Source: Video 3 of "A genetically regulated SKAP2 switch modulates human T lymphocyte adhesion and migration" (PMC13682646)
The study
The authors ask what the adapter protein SKAP2, encoded at a Crohn's disease risk locus, and its homologue SKAP1 do in human T cells. They compare blood donors of different genotypes and change protein levels by gene editing.

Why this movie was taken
It is one of three basal motility movies (Video 1 control, Video 2 SKAP1 knockout, this one SKAP2 knockout). Primary human CD4+ T cells were activated with anti-CD3/anti-CD28, edited with CRISPR-Cas9 as a bulk population, cultured for 7 days after activation, embedded in a 3D bovine collagen I matrix (1.5 mg/ml) in a chemotaxis chamber and left overnight. "Basal" is taken to mean no SDF-1 chemoattractant, although the text cites the movies beside a sentence about SDF-1. Single grey panel, transmitted light, no fluorescent marker. One image every 40 s for 1 h, shown at 7 frames per second (280X); no clock. Scale bar 100 µm.

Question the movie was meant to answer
How do T cells lacking SKAP2 behave in collagen without added chemoattractant, in how much they move, how fast, and along what paths?

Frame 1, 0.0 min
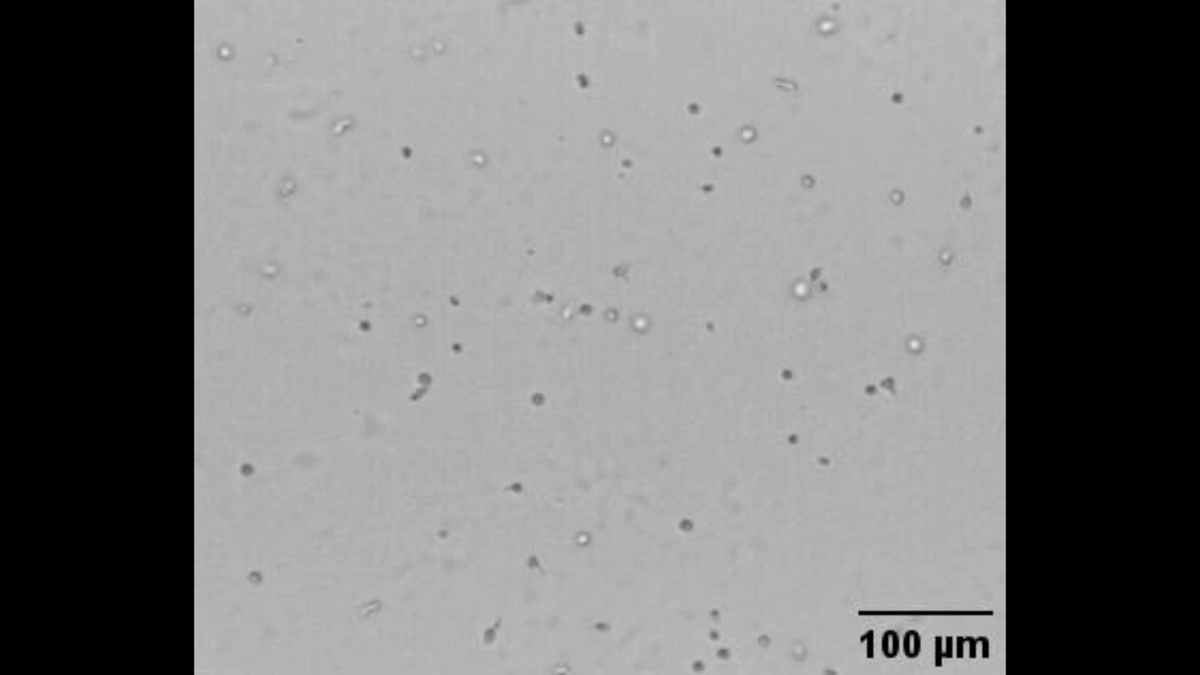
These are activated human CD4+ T cells, edited as a bulk population to remove SKAP2 and suspended in a collagen I mesh, so some cells may still carry the protein. In such gels T cells usually crawl in an amoeboid way: actin polymerisation pushes a front through the pores, while myosin II contracts the rear and draws in a trailing uropod. Activated T cells can do this without added chemokine, and often with little help from integrins. SKAP1 is known to work with ADAP in controlling the integrin LFA-1 in T cells; SKAP2 has been tied to integrin and actin control mainly in myeloid cells. The movie therefore asks whether T cells without SKAP2 still polarise, how fast they move, and whether they hold a direction.

The population starts out mixed. Many cells, roughly 10 µm across, are compact and round, whereas a minority are polarised: in the close-up two have a rounded body with a thin tail, probably a uropod or retraction process, and another is stretched out against a round neighbour. The cells lie at different depths, so bright or dark centres mostly reflect focus rather than health. Polarised shapes suggest that the motile machinery can engage, but one frame cannot show movement, and round cells may be resting, between steps or dead.

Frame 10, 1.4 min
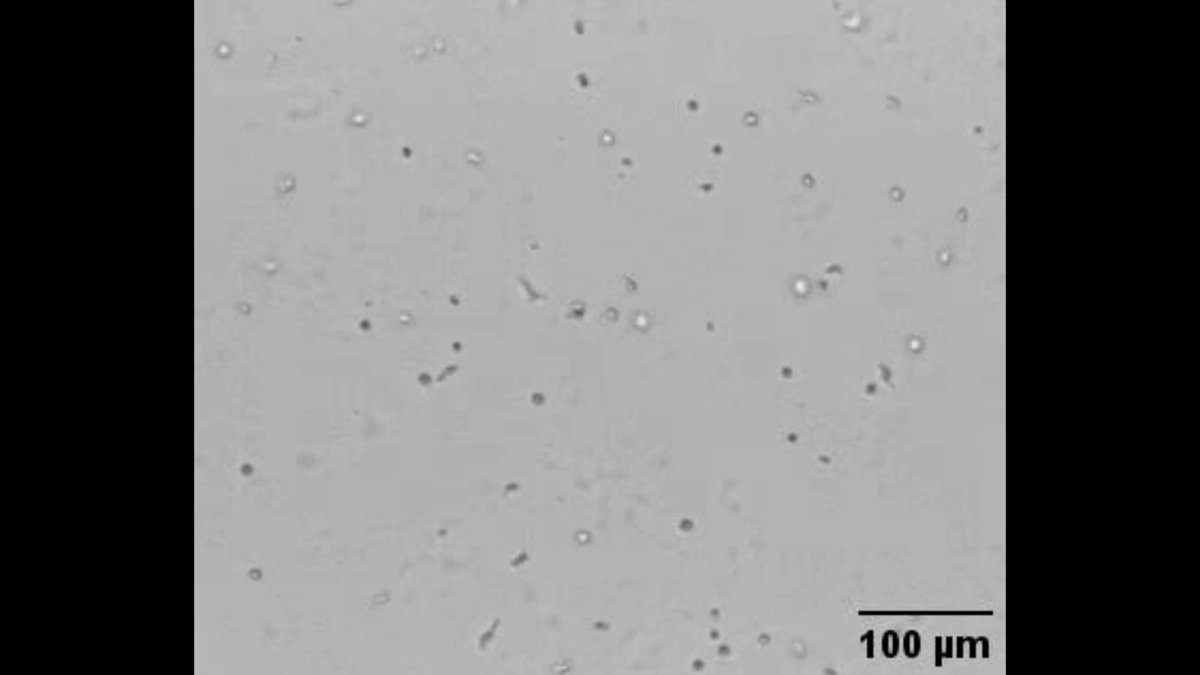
A subset of the cells is crawling fast while most round cells stay put, so the population is split between migrating and stationary T cells. The elongated cell moves past its round neighbour and separates from it, covering about 25 µm in 80 s, or nearly 20 µm/min; the neighbour does not move. Several other elongated cells shift 10–20 µm, in no shared direction, as expected without a chemokine gradient.

One tailed cell draws in its tail and advances away from it, which supports a uropod pulled forward, probably by myosin II. The second loses its thin tail but edges slightly toward that side, so its tail may not have been a uropod. Another cell extends branched processes, then lengthens mainly along one, perhaps testing several pores before committing.

SKAP2 editing has therefore not abolished motility in this population, although the movers could include unedited cells. Whether it changes speed or the motile fraction needs the control.

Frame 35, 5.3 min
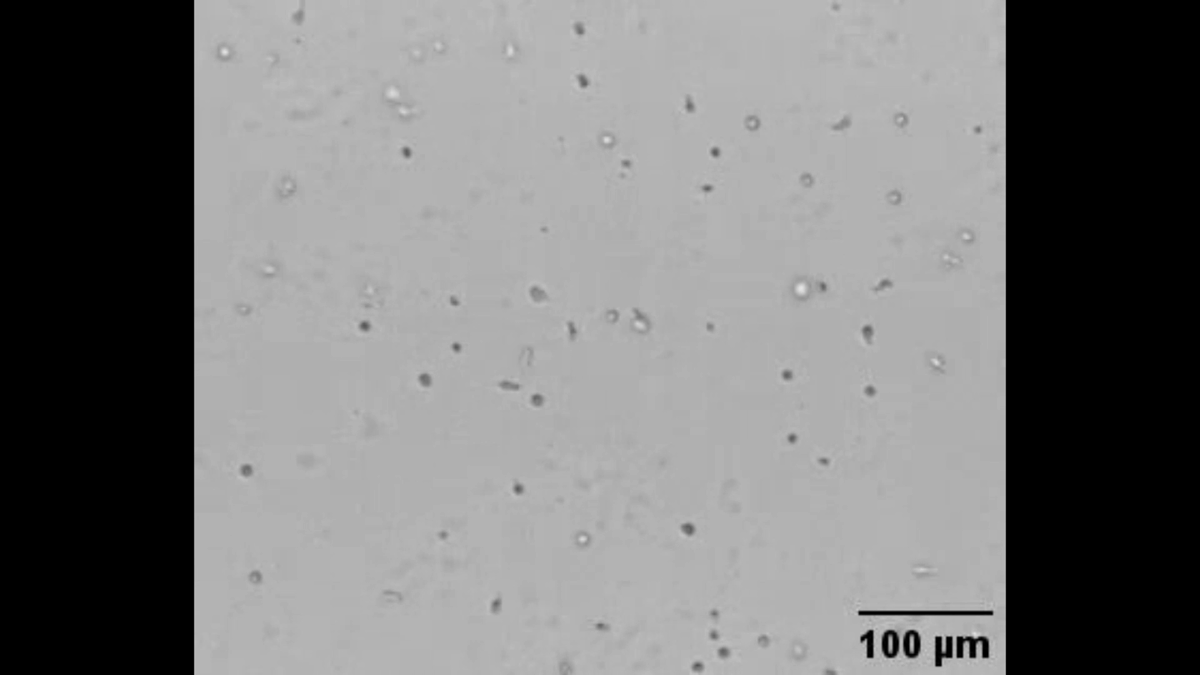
The T cells are switching between crawling and resting, so the split in my last note is partly a snapshot of state rather than two fixed classes. One polarised cell rounds up and then stays in place, and the branched cell shortens into a compact body after little net progress. Conversely, a round cell near the right side of the field stays put for over two minutes, then elongates and advances about 20 µm, while another round cell higher up has just polarised. Probably actin-driven protrusion and myosin contractility lose and regain their front–rear organisation, or cells pause at tight pores.

The elongated cell that left its round neighbour covers roughly 45 µm, slow at first and then near 15 µm/min, along a gently curved path. Another compacts, sends out a forked shape, then moves off in a new direction, consistent with choosing another pore. Headings remain scattered. Most round cells remain still, so these are not drift. Speed and pausing still need the control for comparison.

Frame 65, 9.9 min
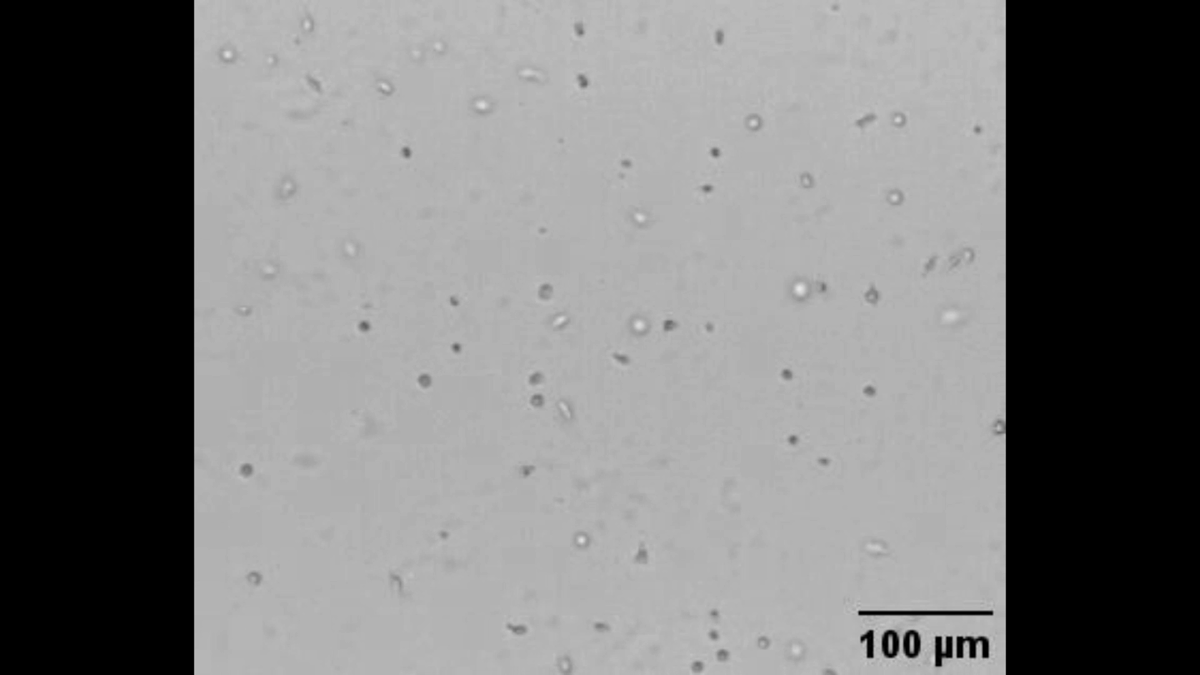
The motile T cells are now clearly using stop-and-go amoeboid migration, and starting to move follows loss of the round shape. A round cell in the upper middle stays put for most of a minute, then elongates and travels about 60 µm at roughly 16 µm/min, passing a stationary cell before becoming compact again. Another near the bottom centre elongates and covers about 40 µm, while a crawler at lower right pauses for two minutes and then resumes. Actin-driven protrusion and rear contraction are probably switching on and off.

In the close-up, one cell emerges beside a round neighbour, lengthens, forks, then becomes compact some 20 µm away. This looks like two competing fronts with one withdrawn, perhaps around collagen fibres. Moving cells pass neighbours without displacing them, though they may lie at different depths.

Four compact cells nearby never move, so a persistently idle or dead fraction probably coexists with the switching cells. Headings remain scattered, and any SKAP2 effect still needs the control.

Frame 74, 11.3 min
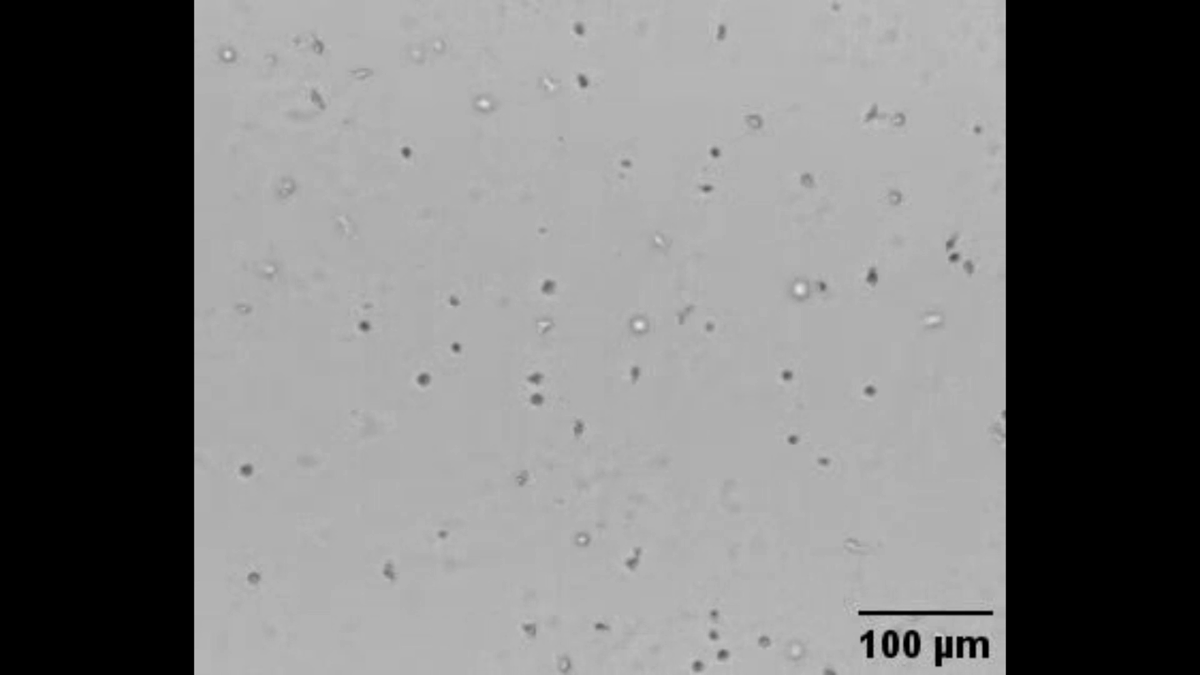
The compact state often looks like a short pause between crawling steps. In the close-up, the cell that compacted after forking has already spread again and drawn itself into a thin, irregular shape about 15 µm away. Its stop lasted little more than a minute, so its migration machinery was probably re-engaged rather than lost.

Nearby, a round-bodied cell with a pointed process moves about 12 µm toward that point and shortens behind it. There the process acts as a leading protrusion, so a narrow extension is not necessarily a uropod. Another cell, at mid-height, elongates slightly and then accelerates, covering about 9 µm in the first 40 s and 14 µm in the second, perhaps as it finds an easier pore.

Shape change need not produce travel: one member of a stacked round pair becomes pointed but stays in place, as if protruding without traction or a passable gap. Several crawlers advance 15–25 µm in scattered directions, while the four compact cells remain still. Polarity and force generation therefore persist in this SKAP2-edited population, though not necessarily at control levels.

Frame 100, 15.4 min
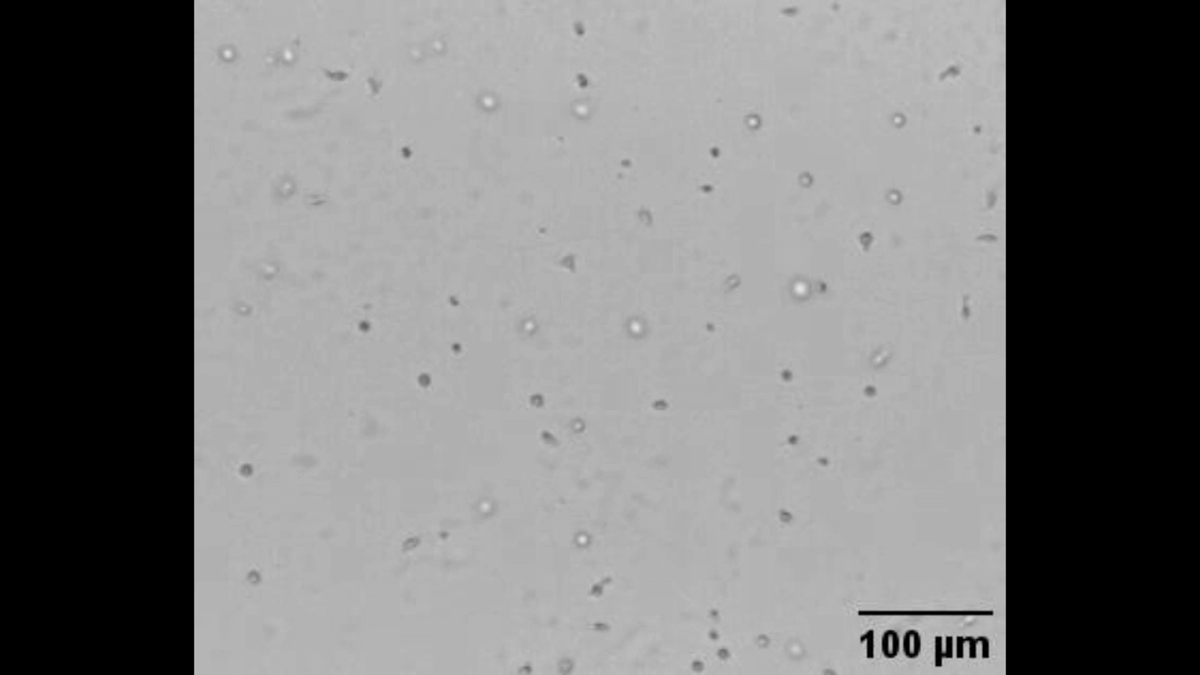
The motile T cells crawl past neighbours without forming stable contacts, and they still pause and restart. In the close-up, an elongated cell reaches a round one, overlaps it for about 40 s, leaves on the far side and continues, covering about 65 µm at a steady 16 µm/min. The round cell is not displaced, so the crawler probably passes above or below it through the mesh. A cluster of three cells also disperses: two crawl away on one side, while the third rounds up for about a minute, re-elongates and leaves the opposite way.

The pointed member of the stacked pair, which had been changing shape in place, has now crossed its partner and travelled about 45 µm, so protrusion without progress was only a stage before productive crawling. Another cell advances about 30 µm, then stalls for two minutes while still changing shape, suggesting continued protrusion without progress. Headings remain scattered, as expected without a gradient.

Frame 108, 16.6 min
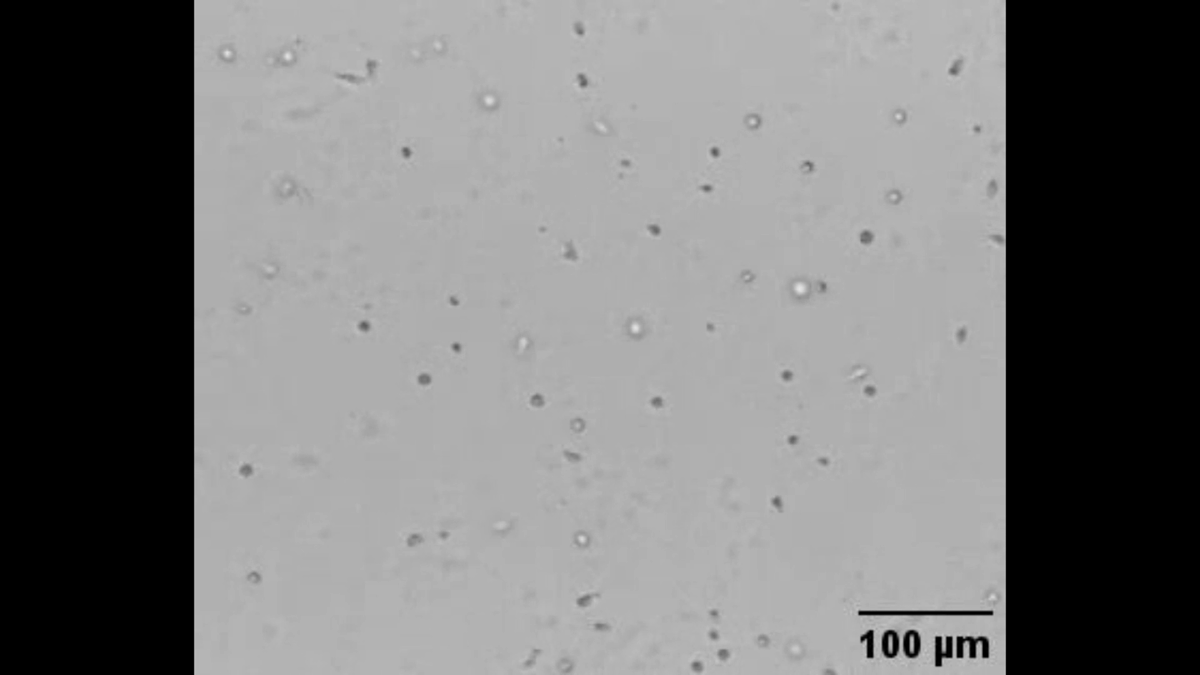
Several resting T cells are polarising and starting to crawl while others round up, so the motile pool is turning over. Three round, bright-centred cells (upper middle, close-up and lower left) move only a few micrometres in the first 40 s. By then the first two have elongated; all three advance roughly 10–13 µm in the next 40 s. Shape thus changes before most of the travel, as if an actin-rich front and contractile rear form before traction becomes productive. Meanwhile a pear-shaped cell on the right and an oval one in the close-up become round with almost no net movement.

The elongated cell in the close-up slips past a round neighbour, stretching and then shortening as it covers about 22 µm, consistent with extension followed by rear retraction. A triangular cell remodels repeatedly yet gains only about 9 µm. Another sharpens from a hollow outline to a dark body as it moves, probably changing depth, so flat tracks may underestimate speed.

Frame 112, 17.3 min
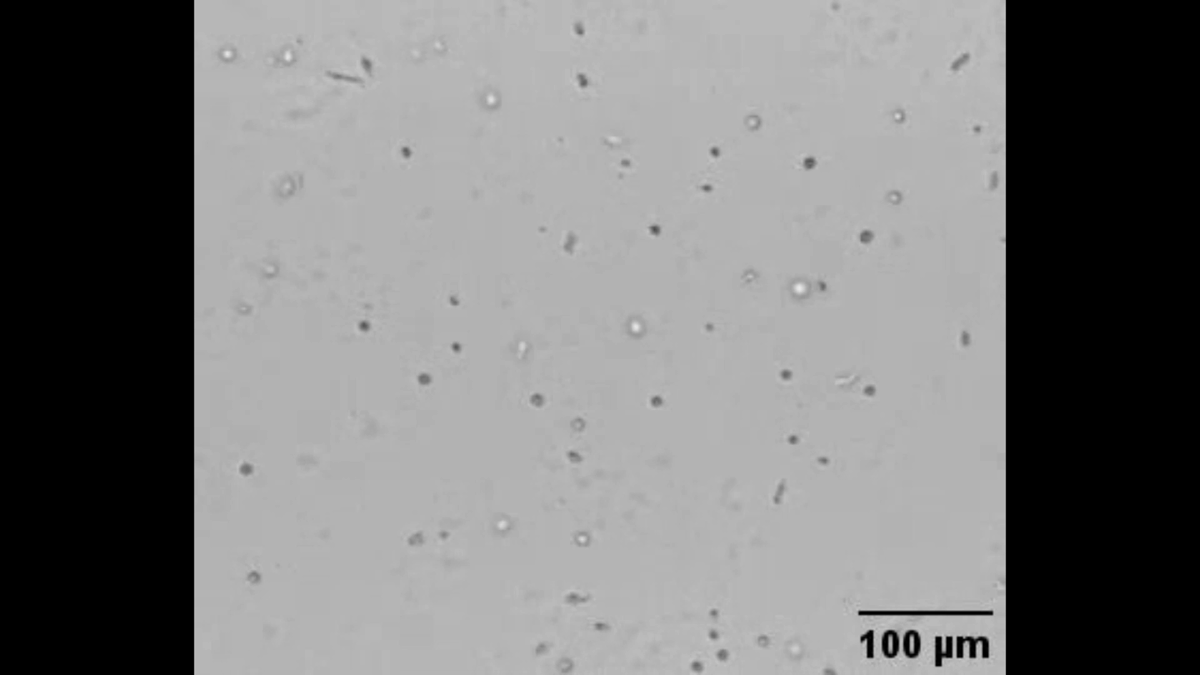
The crawling T cells are caught at different stages of the amoeboid cycle, some lengthening while others shorten. Near the lower edge of the close-up, one cell stretches into a thin, bent shape and shifts about 10 µm away from its round neighbour, which stays put. Below the close-up, a compact, pointed cell becomes a rod and advances about 9 µm toward its new far end. Probably actin pushes the front into pores before myosin II pulls up the rear. Conversely, a cell near the bottom moves about 9 µm while shortening, as if its rear is catching up.

The fastest clear mover, in the upper middle, covers about 14 µm in 40 s (roughly 21 µm/min) and realigns its long axis. The triangular cell becomes narrower but advances only about 6 µm, so shape alone does not predict speed. In the close-up, one ring-shaped cell becomes irregular almost in place, perhaps starting to polarise, and another turns from hollow to dark with little travel, which could be a depth change. Headings remain scattered and most round cells stationary.

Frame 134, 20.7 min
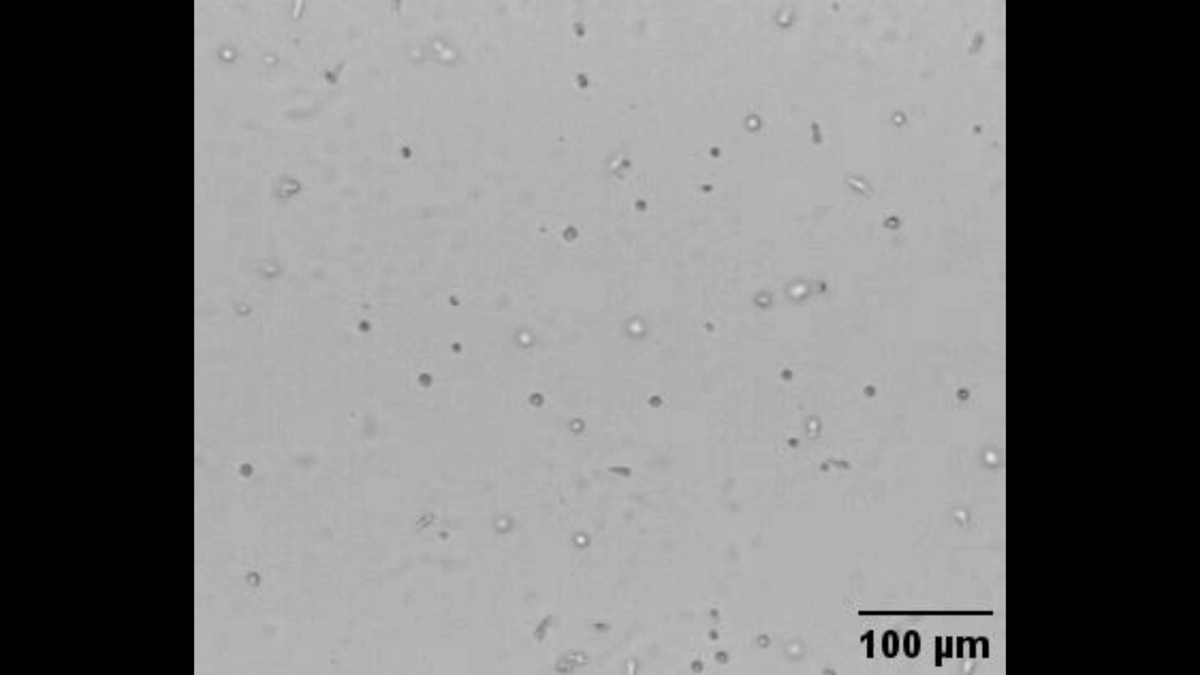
Resting T cells in this SKAP2-edited population are re-entering the crawling state, and some complete a whole cycle of polarising, stepping and rounding up. In the close-up, a round dark cell elongates, covers about 21 µm, and is round again by the end. The ring-shaped cell I suspected of polarising did so, lengthening and advancing about 20 µm before compacting. Two other round cells there elongate and travel roughly 23 and 29 µm. The second had not left its place since the movie began, about 18 min, and goes only after it has changed shape; the first had rested for about 16 min. Long immobility is therefore reversible, and front–rear polarity seems to be built before traction pays off, probably by actin at the front and myosin II behind.

Run length varies. Just outside, one cell takes a single 21 µm step and stops, whereas an upper-left cell covers about 50 µm (near 15 µm/min). Another crawler rounds up briefly, then leaves almost at right angles to its old axis, so pausing may let polarity reset. A large, bright round cell right of centre, immobile so far, begins to lengthen without moving off. Headings stay scattered, and many compact cells still do not move.

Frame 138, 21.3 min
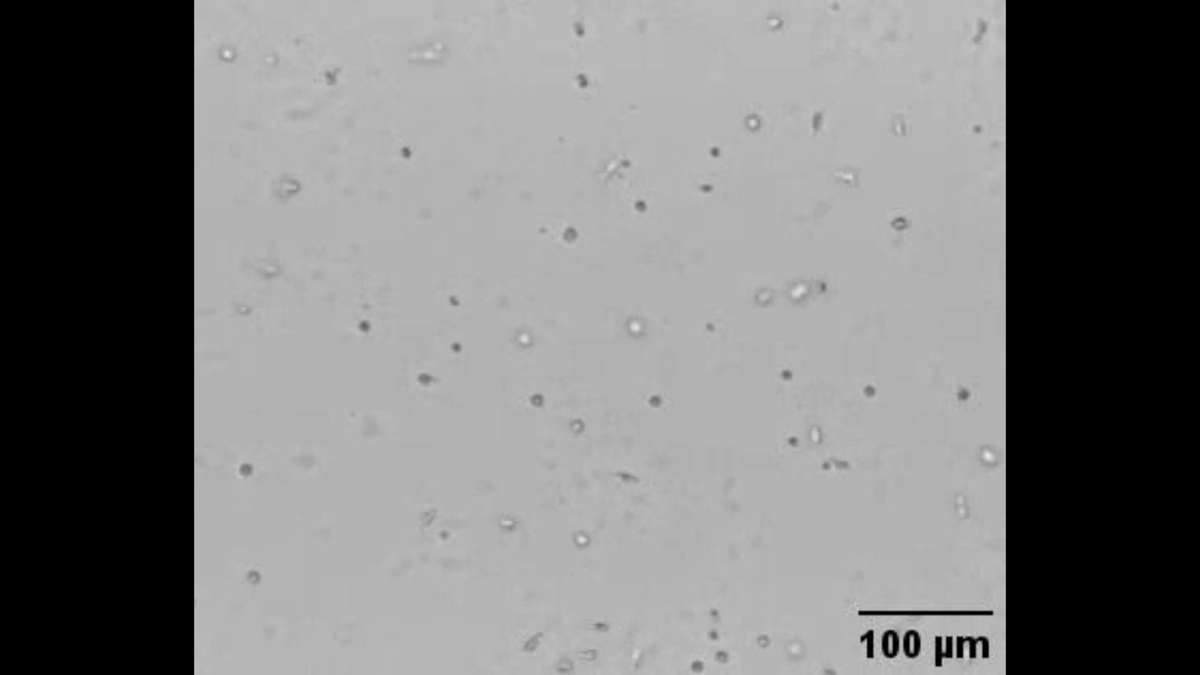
Some resting T cells are breaking their round symmetry while others are already crawling, so cells are still being recruited into movement. In the upper right, a round cell becomes a short rod and shifts about 6 µm. Left of centre, a dark round cell that has rested since the start puts out a small pointed process while its body stays put, the clearest sign here of protrusion before travel, presumably actin-driven.

The large bright cell right of centre, beside a small dark one, is changing differently: it stretches in place and its bright body begins to look two-lobed, with no other cell touching it on the stretching side. That would fit a T cell pinching in two, which is plausible a week after activation, though two cells lying one above the other cannot be excluded.

At the lower right of the close-up, another bright cell lengthens into a waisted shape as it moves about 7 µm, more likely squeezing through a collagen pore. Near the bottom, a bent crawler covers about 14 µm (roughly 20 µm/min), and two overlapping cells separate as one moves off, again without a lasting contact. Near the upper left, a cell withdraws its side process with little travel, probably abandoning that front. Headings remain scattered.

